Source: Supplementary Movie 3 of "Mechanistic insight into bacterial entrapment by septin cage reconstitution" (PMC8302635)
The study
The authors mix purified human septin complexes (SEPT2-SEPT6-SEPT7) with bacteria, without other host cell factors, to study how septins, which are cytoskeletal proteins, interact with bacterial surfaces.

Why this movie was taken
It belongs to a live-imaging series in a microfluidic chamber comparing bacterial species; this one uses Escherichia coli (strain MG1655 according to the text), a close relative of Shigella flexneri. Bacteria were allowed to grow in minimal medium at 37 °C for 2 h, then septin complexes (2.4 µM in the general protocol) were flowed in. Green is msGFP fused to SEPT6 (wild type), so it reports the septin complexes; the bacteria appear in the grey image. Single panel, time-lapse epifluorescence, one image every 10 s; the printed clock (min:s) runs from 00:00 to 08:40. It is not stated whether 00:00 is the moment septins were introduced. Scale bar 5 µm.

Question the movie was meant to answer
What does the septin signal do over time in relation to the E. coli cells, and where in the field does it appear?

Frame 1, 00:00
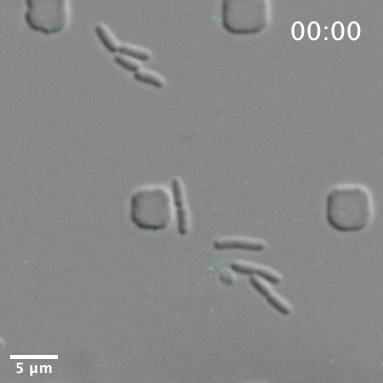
Two partners meet here: living E. coli and purified human septins, with no other host factors. SEPT2, SEPT6 and SEPT7 are GTP-binding proteins that form rod-shaped hexamers, which in other work join end to end into filaments, bundle, and bind membranes, favouring micron-scale curvature and anionic lipids such as cardiolipin. In infected cells, septins assemble cages around Shigella, often starting at division sites and poles. The experiment asks whether septins alone can recognise a close relative's envelope, which presents lipopolysaccharide outermost, or whether they assemble elsewhere in the chamber.

The bacteria look intact and in the growth cycle: several rods sit in end-to-end or offset pairs, and some narrow at mid-cell, as expected of sisters dividing or just separated. These would offer both curved poles and division sites. The square structures are probably chamber pillars.

Septin assembly is minimal so far. msGFP-SEPT6 appears only as faint specks, clearest around a small round body near one rod's pole, with another beside a pillar. No rod carries a septin ring, polar cap or coat. The round body could be a damaged cell or debris. Because septin arrival is not tied to 00:00, the weak signal could mean little protein has arrived or little has assembled.

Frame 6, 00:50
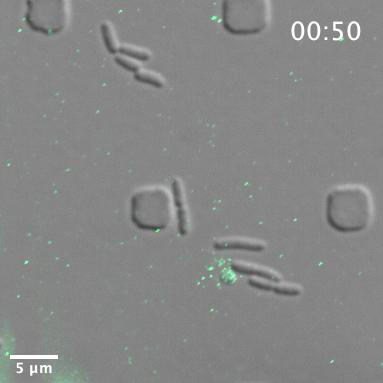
Septins are now assembling or depositing across the chamber, but mostly away from the intact E. coli. msGFP-SEPT6 puncta strengthen from 00:20 and jump in brightness at 00:30, as nearby rods start to pivot. About two thirds of them were already faintly present at 00:20, so the jump may combine new deposition with a change in focus or display, as may the later field-wide dimming. Nearly all hold their places between frames, so they are probably septin clusters stuck to the chamber floor and pillar edges, not freely diffusing complexes.

The round body is the strongest target: it shows a granular septin coat, ringed by clusters where faint specks already lay. If it is a damaged cell, exposed inner-membrane lipids could recruit septins, and the surrounding clusters could mark shed membrane; sticky debris would look similar. The adjacent rod's pole stays uncoated, so proximity alone is not enough. Rods show at most faint isolated specks, with no ring or cap.

A diffuse septin haze enters at the lower left corner at 00:50. It could be the edge of incoming soluble septin or an out-of-focus aggregate. One sister pair and another rod pivot, probably pushed by flow.

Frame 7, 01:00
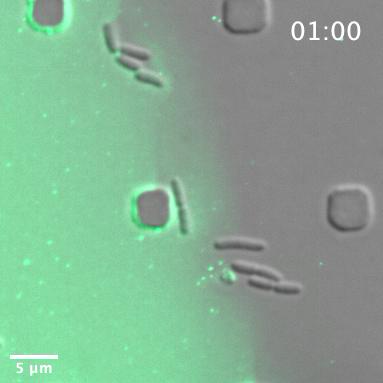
The main septin supply is now reaching this part of the chamber, so the real test of E. coli binding is only beginning. Within 10 s, diffuse msGFP-SEPT6 fills roughly half the field and advances more than 20 µm to a fairly sharp border. That is probably soluble complexes carried by flow, because filament growth would not spread so evenly or so fast. The 00:50 haze was probably its leading edge, and the earlier puncta probably formed from trace amounts.

The exposed pillars still look dark inside, while their brighter rims suggest septin sticking to the walls, though edge optics may contribute. The upper-left rods and the rod beside the pillar are now exposed, yet none shows a clear ring, cap or coat; brightness where two rods meet could be solution between them. The round body's signal shrinks, but puncta ahead of the front also fade by about half, so a field-wide change in focus or displayed brightness is likelier than septin loss.

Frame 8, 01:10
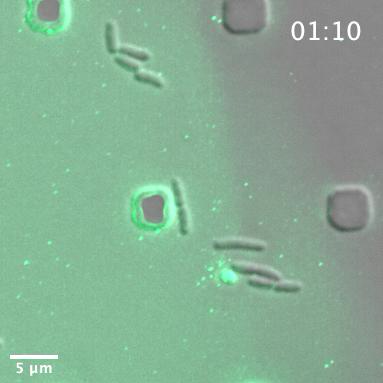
Septins are now concentrating on the small round body beside one rod's pole, while the intact E. coli stay uncoated. Over these 10 s the msGFP-SEPT6 signal there rises from granular to nearly solid and passes its 00:50 level, even as the diffuse signal upstream dims and the stuck puncta recover only part of their earlier brightness. A uniform brightness change cannot explain that, so the arriving septin is probably binding and accumulating on this body. Exposed membrane of a damaged cell remains a plausible but untested cause.

The soluble front keeps advancing unevenly: roughly 8 µm in the upper field and about 15 µm as fainter haze further below. Most puncta near and ahead of it sit where puncta lay at 00:50, so they are mainly the same stuck clusters becoming visible again rather than new arrivals. The rods beside the body are now in septin, yet none shows a ring, cap or coat; one bright speck appears beside a pole in the upper group.

Septin signal also spreads inward across the two exposed pillars, leaving an irregular shrinking core, probably because solution seeps between pillar and glass.

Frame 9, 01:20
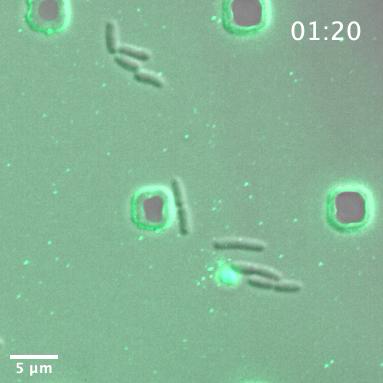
All the E. coli in view are now bathed in soluble septin, yet none shows a ring, polar cap or coat. The msGFP-SEPT6 haze crosses roughly another 15 µm, leaving only the upper right corner weaker; its uneven advance probably reflects the flow around the pillars. The septin signal over the rods does not exceed that of the solution beside them; their dark flanks are mainly transmitted-light relief, already present before septin came. A single speck appears on the flank of the lone rod near mid-length, but it is a point, not a band across the cell. Exposure is still short, so slower binding remains possible.

The round body keeps gaining septin: its signal becomes brighter and broader, although glare may exaggerate its size, and the touching rod still shows no coat of its own.

The two newly reached pillars acquire bright rims and inward bands within 10 s, while the cores of the two reached earlier shrink or blur. This repeat in order of exposure supports seepage beneath the pillars, probably with septin adsorbing to their walls: a material effect rather than bacterial recognition.

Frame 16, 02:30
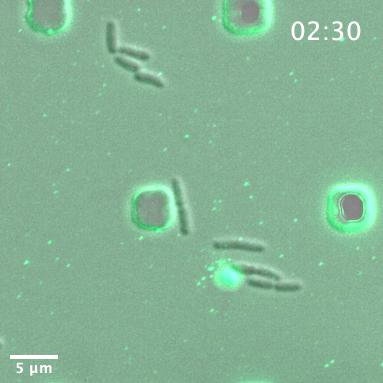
Septin supply is now even across the chamber, yet the intact E. coli still recruit no visible coat. The last weakly filled corner reaches the common msGFP-SEPT6 level by about 01:30, and the haze then holds steady, so late arrival no longer explains the bare rods. Their poles and mid-cell constrictions show no signal above the solution. Two isolated specks, one beside a pole in the upper group and one on the lone rod's flank near mid-length, keep a steady brightness and do not spread into a cap or ring, so local septin contact is not seeding assembly here. Slow binding remains possible, but any affinity for this envelope is not producing rapid assembly. Scattered puncta mostly keep their places without clear growth, fitting stuck clusters rather than active nucleation sites.

The round body keeps its strong septin signal and looks smoother and slightly broader. That could be continued accumulation or out-of-focus glow, and saturation hides which. The touching rod's tip lies in that glare, but its flank is uncoated.

Septin solution keeps seeping under the pillars, in order of exposure. The right pillar's core shrinks more slowly after 02:00 behind a sharp double outline, possibly a liquid edge against trapped air.

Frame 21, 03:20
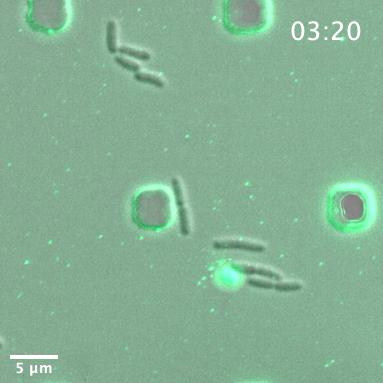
The system has settled into a near-steady state: septins stay dissolved around the E. coli without assembling on them. The msGFP-SEPT6 haze remains even for another 50 s, while poles, flanks and the junctions between sisters stay uncoated. Two minutes after the whole field filled, this makes slow binding less likely, though not excluded. The rods do not visibly grow or separate, as expected over so short a time in minimal medium.

The round body no longer clearly gains septin. Its binding sites may be nearly full, although saturation of the image could hide further accumulation. Its neighbouring clusters stay in place, and puncta elsewhere hold position without growing, some dimming slightly, perhaps through bleaching or focus. Supply alone therefore does not turn them into filaments visible here.

Under the upper pillar, the dark core fades into its surroundings as seepage finishes, whereas the right pillar's sharply outlined core barely shrinks, consistent with a trapped air pocket.

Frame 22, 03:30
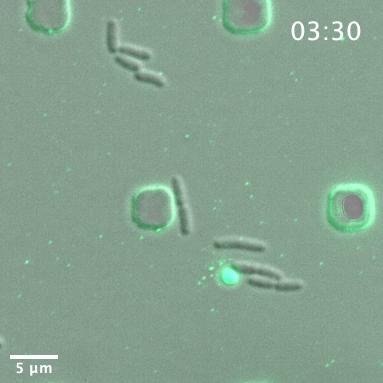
The septin arrangement probably did not change over these 10 s, but a shift in focus now shows it more clearly. The haze of msGFP-SEPT6 dims evenly by about a third across the field, while the glow around the pillars tightens and the rods' outlines change relief. The stuck puncta and pillar rims dim by about a quarter, so a change in detected brightness probably accompanies the refocusing. Soluble septin washing out would more likely leave a moving border, as its arrival did, although a modest drop in concentration cannot be excluded.

The round body resolves into a compact disc about 2 µm across, still intensely loaded with septin and flanked by the same clusters. Its earlier breadth was therefore at least partly out-of-focus glow.

With less glare, the touching rod's pole is easier to see and has no distinct cap, and the other rods remain bare. This strengthens the case that septins discriminate between this body and neighbouring intact E. coli.

Beneath the right pillar, the core narrows slightly and its edge becomes fringed, suggesting further slow seepage, though refocusing contributes.

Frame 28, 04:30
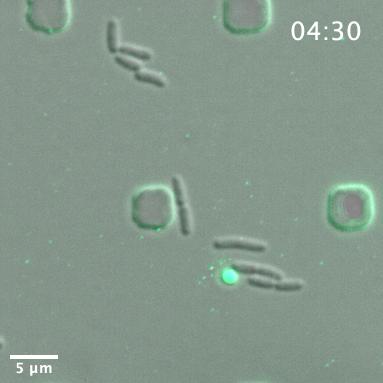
Septins remain selective through this minute: the round body stays intensely loaded, while the intact E. coli beside it recruit no ring, cap or coat. The msGFP-SEPT6 haze falls by about another third without a moving border, with the clearest drop between 03:50 and 04:00. Immobile puncta dim by about half and pillar rims by about a third, so loss of soluble septin alone is an incomplete explanation; focus, bleaching or illumination probably contributes. Even so, this second decline makes a falling septin supply harder to dismiss than at 03:30.

The round body keeps its place and neighbouring clusters, but its unsaturated edge also weakens and its apparent width falls from about 1.9 to 1.6 µm. Its bright centre is saturated, so its constancy cannot show that septin is stably held; some loss or exchange could be hidden. Against the weaker background, the rods' poles and constrictions are still bare, so the haze was probably not masking a strong coat. The isolated specks on the upper-group pole and the lone rod's flank fade along with those on the floor.

Under the right pillar, the core persists at nearly the same size but loses contrast and its fringes, suggesting slow seepage or defocus.

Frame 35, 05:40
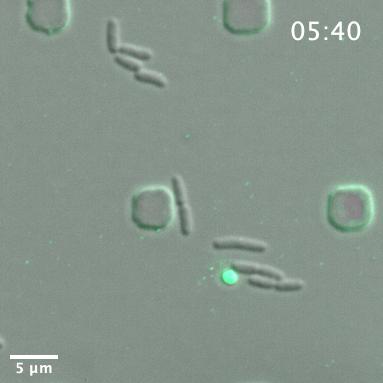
Septins have settled into a stable, selective distribution: the round body keeps its intense msGFP-SEPT6 load, while the E. coli around it stay bare at poles, flanks and constrictions, including the pole beside the body. More than four minutes after the chamber filled, slow recruitment to these envelopes looks increasingly unlikely, at least at the sensitivity of this image.

The stationary puncta fade gradually in place, and several of the faintest nearly disappear, while the haze declines only slightly. Bleaching of clusters that exchange little protein with solution would explain this, as mobile septin could be replenished by flow; slight defocus or slow disassembly could contribute. The puncta are clearly not growing into visible filaments. The body's steady brightness says little about exchange because its signal is saturated.

Some rods are probably growing. The sister pair beside the pillar and the lone rod now measure roughly 8% and 5% longer than at 00:00, whereas the pillar shows no comparable trend, although refocusing may add to the gain. Their bare surfaces would then belong to living, elongating cells. Under the right pillar, the core keeps its size and slowly loses contrast.

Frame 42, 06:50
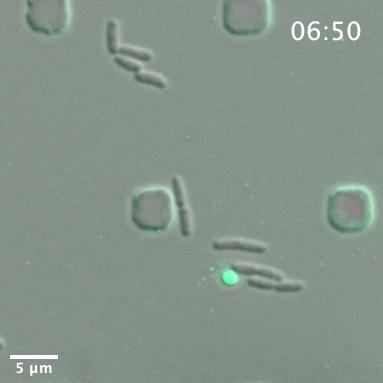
The system did not visibly change over these 70 s: septins stay concentrated on the round body, and the intact E. coli stay bare at their poles, flanks and constrictions, including the pole beside it. With more than five minutes of exposure since the field filled, continued absence of a coat points to weak or no septin affinity for these envelopes under these conditions, though a sparse layer could escape detection.

The msGFP-SEPT6 haze, pillar rims and faint puncta brighten and dim together, stronger at 05:50–06:00 and 06:30–06:40 and weaker at 06:20 and 06:50. Such reversible, field-wide swings probably come from illumination or focus rather than septin assembly and loss. The puncta fading I noted at 05:40 may therefore be partly the same fluctuation, so it is weak evidence for bleaching or exchange.

The clusters beside the body hold position without extending into visible filaments, and the rods show no measurable growth or separation.

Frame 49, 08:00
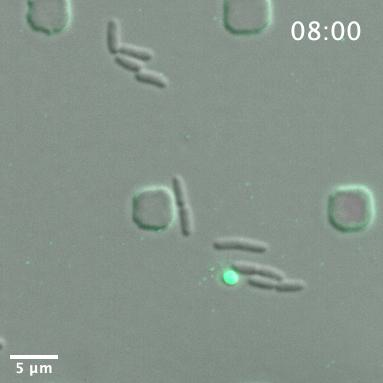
Septin distribution did not visibly change over these 70 s. The round body holds its compact, intense msGFP-SEPT6 load with the same small clusters beside it, while the intact E. coli remain bare at poles, flanks and constrictions. The haze and puncta strengthen slightly around 07:20–07:50 and weaken again by 08:00, repeating the earlier field-wide fluctuations rather than showing new assembly or loss.

More than six minutes after the chamber filled, curved poles and division sites are evidently not sufficient for visible recruitment here. Surface chemistry probably matters. MG1655 makes lipopolysaccharide without O-antigen (PMC12505904), so long sugar chains are unlikely to be the shield. In other work on Shigella, septins bind lipid A, and bind more as shorter lipopolysaccharide exposes it (PMC13732209). Yet the O-antigen-deficient Shigella in this study's companion movie gains a coat within two minutes, so losing O-antigen alone does not explain the difference. The E. coli core sugars or other envelope features might still hide what septins bind, which is a guess. The body might expose such lipids, though its identity remains untested.

The rods show no resolvable elongation beyond slight drift, which 70 s of slow growth would not reveal.

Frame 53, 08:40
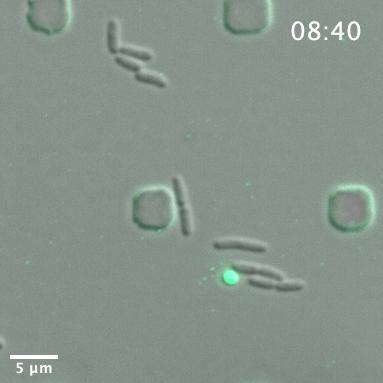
Septins end the movie as they have been for minutes: concentrated on the round body and absent, at this sensitivity, from the intact E. coli. Over these 40 s the msGFP-SEPT6 load on the body and its neighbouring clusters holds steady. A few faint specks on the open chamber floor come and go within the usual flicker, and none extends into a visible filament.

Seven minutes after the field filled, no rod has gained a ring, cap or coat, even where a pole lies beside the body. The septin on that body shows that at least some of the supplied protein could bind, so the bare rods probably reflect their surface rather than inactive septin. The comparison has limits: it rests on a single unidentified body, which could be a damaged cell or debris.

The rods do not visibly separate, but the sister pair beside the pillar and the lone rod are about 8% and 5% longer than at 00:00. Little of that gain comes after 05:40, so either growth has slowed or earlier refocusing inflated it. Arrested growth is therefore a less likely reason for the missing coat, though no complete division was seen.

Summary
Purified septin hexamers can bind membranes and assemble into filaments, so a bacterium is coated only if its surface offers something they bind. At 00:00 msGFP-SEPT6 forms only faint specks, mostly near a small round body by one rod's pole. Stuck puncta brighten at 00:30, many of them already faintly present, and the body shows a granular coat by 00:50. A front of soluble septin, probably carried by flow, crosses from about 01:00 and fills the field by about 01:30. The body loads heavily from 01:10. Septin solution probably also seeps beneath the pillars, where it leaves bright rims. After 03:30 the haze, puncta, rims and the body's glow all weaken, through some mix of focus, illumination, bleaching and perhaps lower supply, while the body's saturated centre stays bright to 08:40. No intact E. coli shows a ring, cap or coat. One sister pair and the lone rod measure about 8% and 5% longer at the end than at the start, so some cells were probably growing.

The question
The septin signal arrives as a diffuse haze, then persists mainly on one round body. Weaker signal lies in solution, in clusters on the chamber floor and at pillar edges. It does not visibly accumulate on intact E. coli, at poles, flanks or constrictions, for about seven minutes after the field fills. Two isolated specks, one beside a pole and one on a rod's flank near mid-length, appear as septin arrives but never spread and later fade. In the companion movies, O-antigen-deficient Shigella gains an obvious septin outline within two minutes with the same SEPT6, and over about five minutes with a mutant SEPT6, so seven minutes is a fair test. Those movies are magnified further and displayed differently. Frames 01:10 and 03:20 show exposed, bare rods; 05:40 and 08:40 confirm this against a weaker haze. Where septin goes is clear, but why is only partly answered: sparse binding could escape epifluorescence, the rods are few, and the movie cannot identify the body or the surface feature responsible.

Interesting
1. The round body captures septin before the main front and remains bright, while the rod beside it stays bare. It could be a damaged cell or spheroplast exposing inner-membrane lipids. Selective binding is well supported in this field, but the body's identity is a guess. A membrane-integrity dye and a cardiolipin dye, with deliberately permeabilised E. coli alongside, would test it.

2. MG1655 lacks O-antigen (PMC12505904), yet O-antigen-deficient Shigella is coated and this strain is not. Septins bind lipid A where shorter lipopolysaccharide exposes it in Shigella (PMC13732209), so E. coli's core sugars or other envelope features may matter. This is a guess; E. coli with progressively truncated cores would test it.

3. Stuck puncta never extend into visible filaments, and many fade after 03:30. They may be inactive aggregates that bleach or slowly dissociate. I am confident they do not extend, but not why they fade. The body's glow fades too, and saturation may hide further loss from it. Photobleaching recovery and unsaturated imaging with fewer exposures would separate these.

4. Some rods lengthen while pillar dimensions show no similar trend. If so, soluble septin does not stop their growth, and growing envelopes still recruit none. In other work, septins bound to Shigella slow its growth (PMC13732209). My confidence is moderate, because most of the gain comes before 05:40 and focus changes affect the outlines. Hour-long imaging with and without septin would settle it.

